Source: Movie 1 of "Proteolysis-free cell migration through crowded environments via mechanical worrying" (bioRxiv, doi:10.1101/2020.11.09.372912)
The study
The authors embed melanoma cells in dense but soft fibrous collagen I gels (bulk stiffness about 1 kPa), image them in 3D by light-sheet microscopy more than 1 mm from any stiff surface, and ask how rounded, blebbing cells migrate in such surroundings.

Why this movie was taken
It accompanies the introduction of the gel and imaging set-up. It shows a single optical slice of a light-sheet time-lapse. The collagen carries Alexa Fluor 568 (only a small fraction of it is labelled) and is shown in inverted grey, so dark means more collagen signal. One melanoma cell is present but unlabelled, so it has no signal of its own. The melanoma line is not stated for this movie, and no drug treatment is mentioned. Single panel. The printed clock (HH:MM) runs from 00:00 to 02:15 over 28 frames, about 5 min apart if evenly spaced. Scale bar 20 µm.

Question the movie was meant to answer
What, if anything, happens to the collagen near the cell over about two hours, and how does it compare with collagen farther away?

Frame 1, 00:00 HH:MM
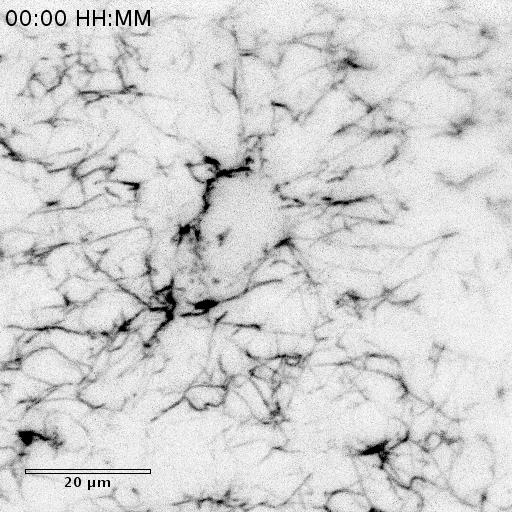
A melanoma cell sits in a soft mesh of collagen I fibrils, joined by entanglement and weak, non-covalent contacts. Rounded melanoma cells have a contractile actomyosin cortex, and pressure pushes the membrane out as blebs wherever it detaches. To advance, such a cell must squeeze through pores, push or pull fibrils aside, or remove them. In other systems, adhesions haul fibrils inward, surface proteases cut them, and cells take up collagen by endocytosis or macropinocytosis. The movie asks whether this matrix is only a passive scaffold or is remodelled locally; distant collagen serves as the internal control.

The unlabelled cell probably fills the fibre-poor pocket, roughly 12 by 18 µm, which is larger than most neighbouring pores. Thick, intense collagen lines one side and one end of it, while the opposite side has thinner, sparser fibrils, some running outward from the edge. This asymmetry suggests that the cell has already gathered or compacted matrix, but dense clumps also occur far away, so uneven gelation could explain part of it. Faint puncta within the pocket could be internalised collagen or fibrils crossing the slice against the cell surface. One time point shows neither force nor degradation; fibre displacement or loss near the cell, absent farther off, would.

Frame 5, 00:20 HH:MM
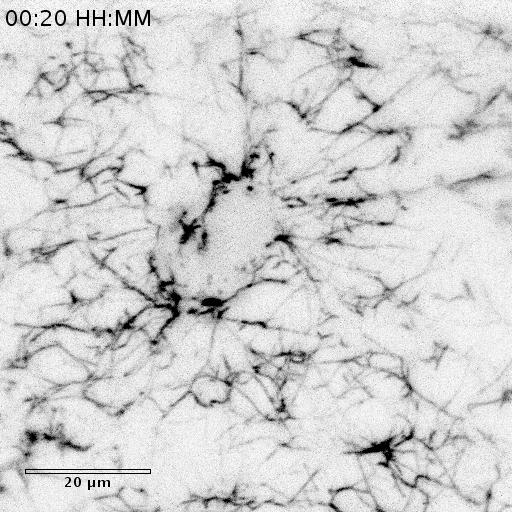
The melanoma cell is probably pulling on collagen, both at its surface and well beyond it. The network drifts by about 1 µm as a sheet and keeps its architecture, but on top of that drift most of it converges on the cell, by about 0.3 µm near the cell and rather less 40 µm away. That pattern fits a contractile cell in a soft fibrous gel better than drift alone; contracting fibroblasts are also known to move collagen far beyond themselves (PMC6478854). Against this, the dense band capping one end buckles into a V toward the pocket, mostly by 00:10, and a bright junction on the fibre-poor side extends inward by 1 to 1.5 µm. Both fit actomyosin tension passed through adhesions better than outward pushing by blebs.

On the collagen-rich flank, the internal speck travels almost 4 µm to the peripheral clump by 00:15, shrinks to a small punctum at the tip of a strand that was already there, and is no longer separate at 00:20. It may be a fibril being gathered at the surface. A compact punctum appears beneath the capping band by 00:15 and persists, perhaps a fragment or internalised collagen. Faint material toward the opposite end fades, but the slice also shifts in depth, so this does not establish degradation.

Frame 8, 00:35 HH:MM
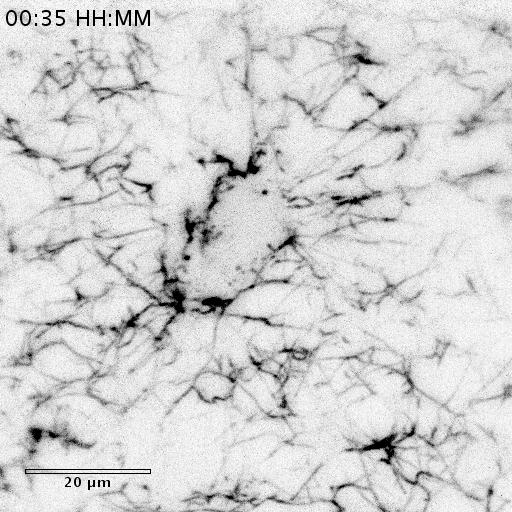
The melanoma cell keeps rearranging collagen at its surface and may now be moving small pieces of it. The punctum beneath the capping band travels about 2 µm away from the band, toward the fibre-poor side, mostly by 00:30, whereas distant collagen shifts together by only about 1 µm. Independent movement fits a detached fragment or an endocytic cargo better than an intact fibre, although a tilted fibre crossing the slice could still mimic it.

On the collagen-rich flank, the clump becomes narrower while the strand beside it turns fuzzy and granular. A new compact punctum lies just below by 00:30 and persists, which suggests fragmentation or uptake, but rotation out of the slice cannot be excluded.

The bright junction on the opposite side moves outward by roughly 1 µm relative to the network and aligns along the cell edge, so its earlier inward pull was not sustained; tension there probably fluctuates. Collagen at the cell's far end largely holds its position, as does distant collagen its architecture.

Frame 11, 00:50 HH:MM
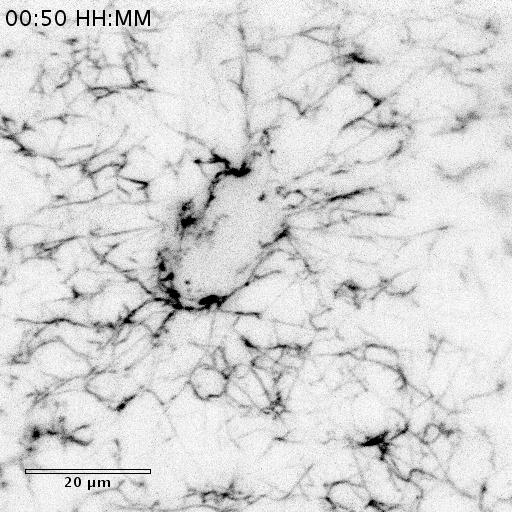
The melanoma cell probably pulls in more of its surroundings while reworking the collagen at its surface in small steps. The matrix on the fibre-poor side moves about 1 µm toward the cell, whereas the matrix beyond the collagen-rich flank shifts only about half as far in the same direction, so the two sides close on the cell by about 0.5 µm. The junction on the fibre-poor side travels with that matrix, and strands below it now run straighter along the cell edge. A renewed contraction carried through adhesions fits this, although uneven drift or a small depth change could add to it. At the far end, separate clumps now appear joined by a continuous curved band, consistent with local compaction.

The upper punctum moves roughly another 1 µm inward, mostly by 00:40, then becomes less compact, so it still behaves like a loose fragment or endocytic cargo. The flank punctum is lost by 00:45, so its earlier persistence was brief; a small speck lower down at 00:50 cannot be confirmed as the same object. The nearby granular strand fades, and the capping band loses part of one arm beside scattered granules, suggesting breakup. However, distant clumps also appear and fade as the slice changes depth, so degradation remains unproven.

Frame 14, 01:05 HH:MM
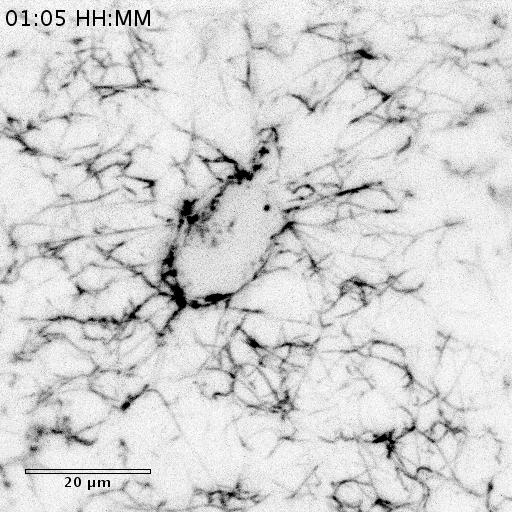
The melanoma cell appears to be gathering collagen along its edge while small pieces probably move within it. The upper punctum regains a compact, round shape by 00:55 and travels about 2 µm deeper into the pocket relative to the network, mostly by 01:00, then slows. Its earlier loss of compactness was therefore brief. A round object that persists and moves independently is increasingly consistent with endocytic or macropinocytic cargo, though without a membrane marker a loose extracellular fragment remains possible.

On the collagen-rich flank, the clump breaks into puncta and regroups, while fuzzy granules spread several micrometres into the pocket, as would fit uptake or fragmentation. Below it, the patchy flank band thickens and nearly closes its gap; beyond the cap, scattered granules become a denser beaded chain. Accumulation therefore accompanies any breakup. The fibre-poor junction mostly follows the shared shift of about 1 µm, giving little new sign of pulling. Distant strands also change with depth, so degradation remains unproven.

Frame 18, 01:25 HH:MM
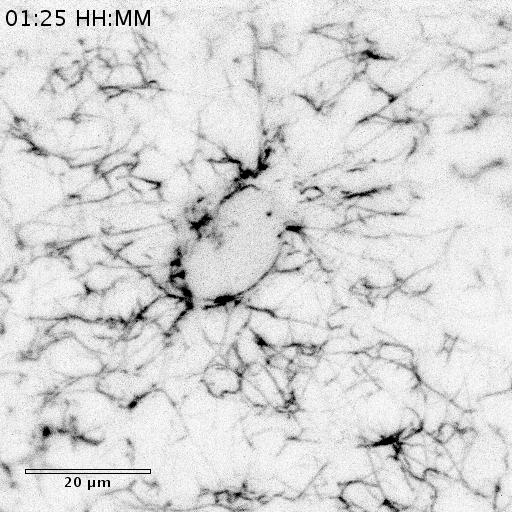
The melanoma cell keeps reshaping the collagen coat at its surface, probably by both pushing and pulling. On the lower fibre-poor side, converging strands become one smooth arc that bows outward by roughly 1 µm relative to the network, as if an expanding or rounding cell edge were pressing on them. The junction just above shifts slightly inward, so tension may persist there.

The upper punctum travels with the network until 01:20, then moves about 1 µm deeper into the pocket by 01:25. It also gets smaller and fainter. This stepwise motion still fits vesicular cargo, or a loose fragment.

On the flank, the upper part of the clump thins by 01:15 while its lower part consolidates, and the fuzzy granules in the pocket become sparse. A gap opens in the coat at the far-end corner, so the continuous band noted earlier was not lasting. Beneath the cap, collagen now curves around the cell's end. A distant clump also fades after 01:10, so a depth change may explain some of these losses; degradation remains unproven.

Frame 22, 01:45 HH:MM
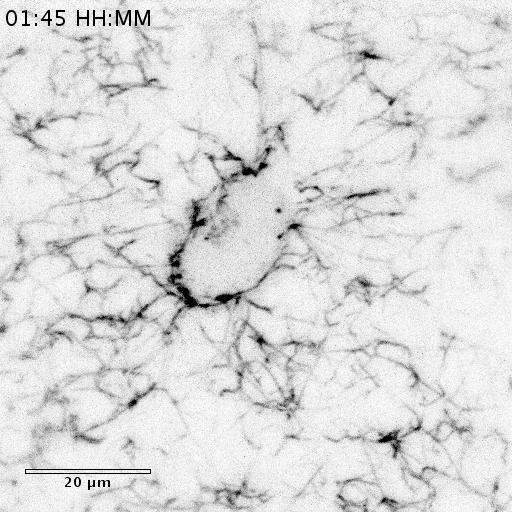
The melanoma cell probably keeps drawing collagen into its coat while fragments or cargo gather at the collagen-rich flank. At the far-end corner, the gap seen at 01:25 closes by 01:35 and stays closed, so compaction there is recurrent rather than steadily progressive. Along the flank, the clump lengthens with the cell edge. Granular collagen beside it spreads into a patch several micrometres wide by 01:35 and persists, as would fit uptake or fragmentation, though surface collagen caught obliquely could look similar. A compact speck below it at 01:40 is too brief to interpret.

The upper punctum moves about 1.5 µm toward the fibre-poor edge, dims at 01:40, then returns sharply. It does not travel steadily inward, so it could be jostled cargo or a loose fragment.

The curved strand beneath the cap disappears and the pocket now reaches the cap, perhaps because the cell end pressed outward. However, a distant clump and loop also vanish, so a depth change remains possible and degradation unproven.

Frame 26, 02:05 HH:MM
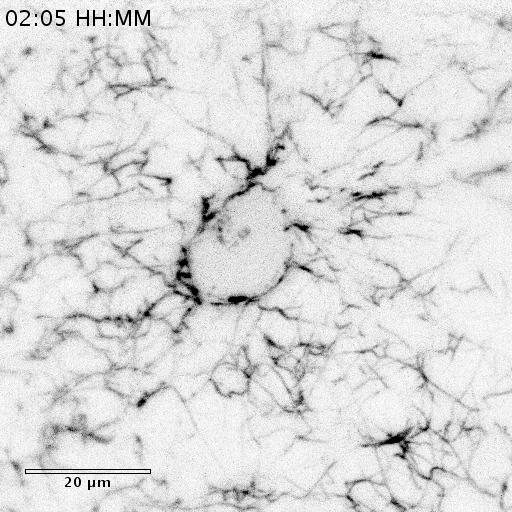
The melanoma cell rounds up and begins to push its fibre-poor side outward. The pocket shortens from about 20 to 18 µm and widens from about 12.5 to 14 µm. From 02:00 its lower fibre-poor border moves out by about 1 µm relative to the network, carrying the strands attached there outward with it. At the other end, collagen gathers beneath the cap by 02:00 and forms a nearly continuous curved band by 02:05, so the cell end has probably withdrawn from the cap. Shortening at one end with bulging at a thinly covered side fits a cortex that contracts and drives pressurised cell contents against the weaker matrix, but no cortex or membrane is labelled and blebs cannot be seen here.

On the flank, the granular patch is densest at 01:50, loosens, then condenses by 02:05 into a small blob beside a curved strand, about 2 µm deeper in the pocket relative to the network. That favours uptake or transport of fragments, though obliquely sliced surface collagen remains possible. The far-end corner gap reopens by 01:55 and persists, so the coat there is repeatedly remade. The slice also changes depth in this interval, as distant fibres return, so part of the shape change could come from that and degradation remains unproven.

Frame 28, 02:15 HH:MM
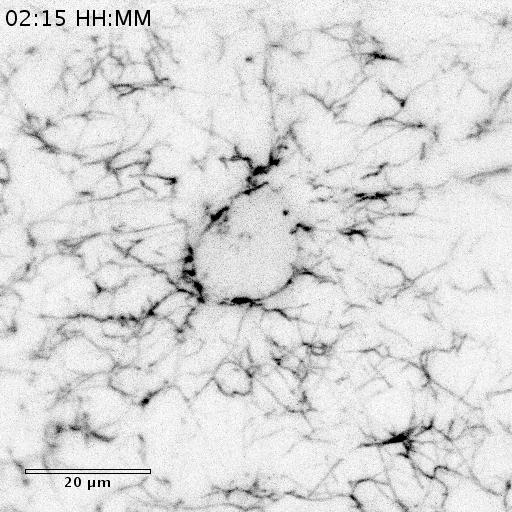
The melanoma cell stays rounded at the end of the recording and keeps bulging into its fibre-poor side. The lower border there moves out by nearly another 1 µm, bowing the strands along it. The pocket is now about 18 by 14 µm, so the rounding has lasted. The band beneath the cap opens at its thin outer arm, but its thicker part still joins the cap to the flank. The flank clump meanwhile moves 1 to 1.5 µm inward and turns to lie along the cell edge, as a fibre bundle drawn in by a contractile cortex or pressed flat by the surface would do. So the cell appears to draw collagen in on one side while pushing it out on the other.

Beside the clump the granules thin, and the small blob deeper in the pocket breaks into faint specks, so its compact form at 02:05 was brief and not evidence of lasting collection. The upper punctum sharpens but mostly follows the network.

Over two hours, collagen at the cell was repeatedly gathered, bent and broken up, while distant collagen kept its architecture and drew slightly closer to the cell. This supports mechanically active remodelling, strongest at the surface, perhaps with fragment uptake. Degradation remains unproven, because collagen outside the cell also fades as the slice changes depth.

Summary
Rounded melanoma cells combine cortical contractility, membrane protrusion and adhesion, so in this soft, weakly joined collagen the unlabelled cell can displace fibrils as well as squeeze between them. At 00:00 it probably occupied a fibre-poor pocket with dense collagen along one flank and over one end. By 00:20 the cap had buckled inward, which fits actomyosin pulling through adhesions. By 00:50 the surrounding network had converged on the cell by about 0.6 µm, and this then changed little. By 01:05 flank collagen had become a thick, patchy coat, with granules spreading several micrometres into the pocket. By 01:25 strands on the opposite side formed a smooth arc bowed outward, suggesting pushing as well. The far-end coat closed by 01:35 and reopened by 01:55, so compaction was repeated rather than steady. After 01:55 the cell rounded up: the pocket changed from about 20 by 12.5 µm to 18 by 14 µm, its lower fibre-poor border bulged out by about 2 µm, and by 02:15 the flank clump lay along the cell edge. The cell changed shape but made no clear net advance. Blebs, adhesions and forces are inferred; in the companion tunnelling movie blebs change between frames 15 s apart, too fast to follow at 5 min.

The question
Collagen near the cell is pulled, bent, gathered into a coat, pushed outward on the fibre-poor side and broken into granules, some perhaps internalised. Distant collagen mostly drifts, by about 5 µm over the movie, with its architecture kept. It is not wholly passive, because most of it also draws 0.5 to 0.9 µm closer to the cell. Pattern change is graded: between successive frames the collagen pattern correlates at about 0.74 within 8 µm of the cell centre, a zone that includes the cell interior, about 0.85 at 8 to 14 µm and above 0.9 beyond 14 µm. In other cancer cells in collagen, both pushing and pulling on fibres are known (PMC9098560). Depth change is the main confounder: a distant loop beyond the far end is partly lost by 01:05, mostly missing at 01:35 to 01:45 and back by 02:05, so its loss was not degradation. Comparing 00:35 with 02:15, similar in depth there, still shows the coat reshaped and the fibre-poor border pushed out. Neither proteolysis nor uptake is shown.

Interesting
1. The upper punctum stays compact in most frames and ends about 4 µm from its 00:35 position relative to the network, with most of that travel done by 01:05. It could be collagen in an endosome or macropinosome, or a loose fragment (moderate confidence in independent movement, low in uptake). Some cancer cells do internalise collagen (PMC3390374). A membrane marker with pH-sensitive labelled collagen, plus macropinocytosis or dynamin inhibitors, would separate these.

2. Granules concentrate beside the collagen-rich flank in two waves, around 01:05 to 01:10 and most widely at 01:35 to 01:50, and thin by 02:15. The cell may process collagen at one polarised site (moderate for location, low for mechanism). 3D imaging with PI3K, actin and bleb markers, with and without protease inhibitors, would test this.

3. Collagen on opposite sides of the cell draws together, mainly before 00:50, and remains so. Traction probably reaches tens of micrometres through the fibres (moderate for convergence, low for cause, since gel-wide compaction, uneven drift or depth change could contribute). 3D displacement mapping before and after myosin inhibition or integrin blocking, and in cell-free gel, would test it.

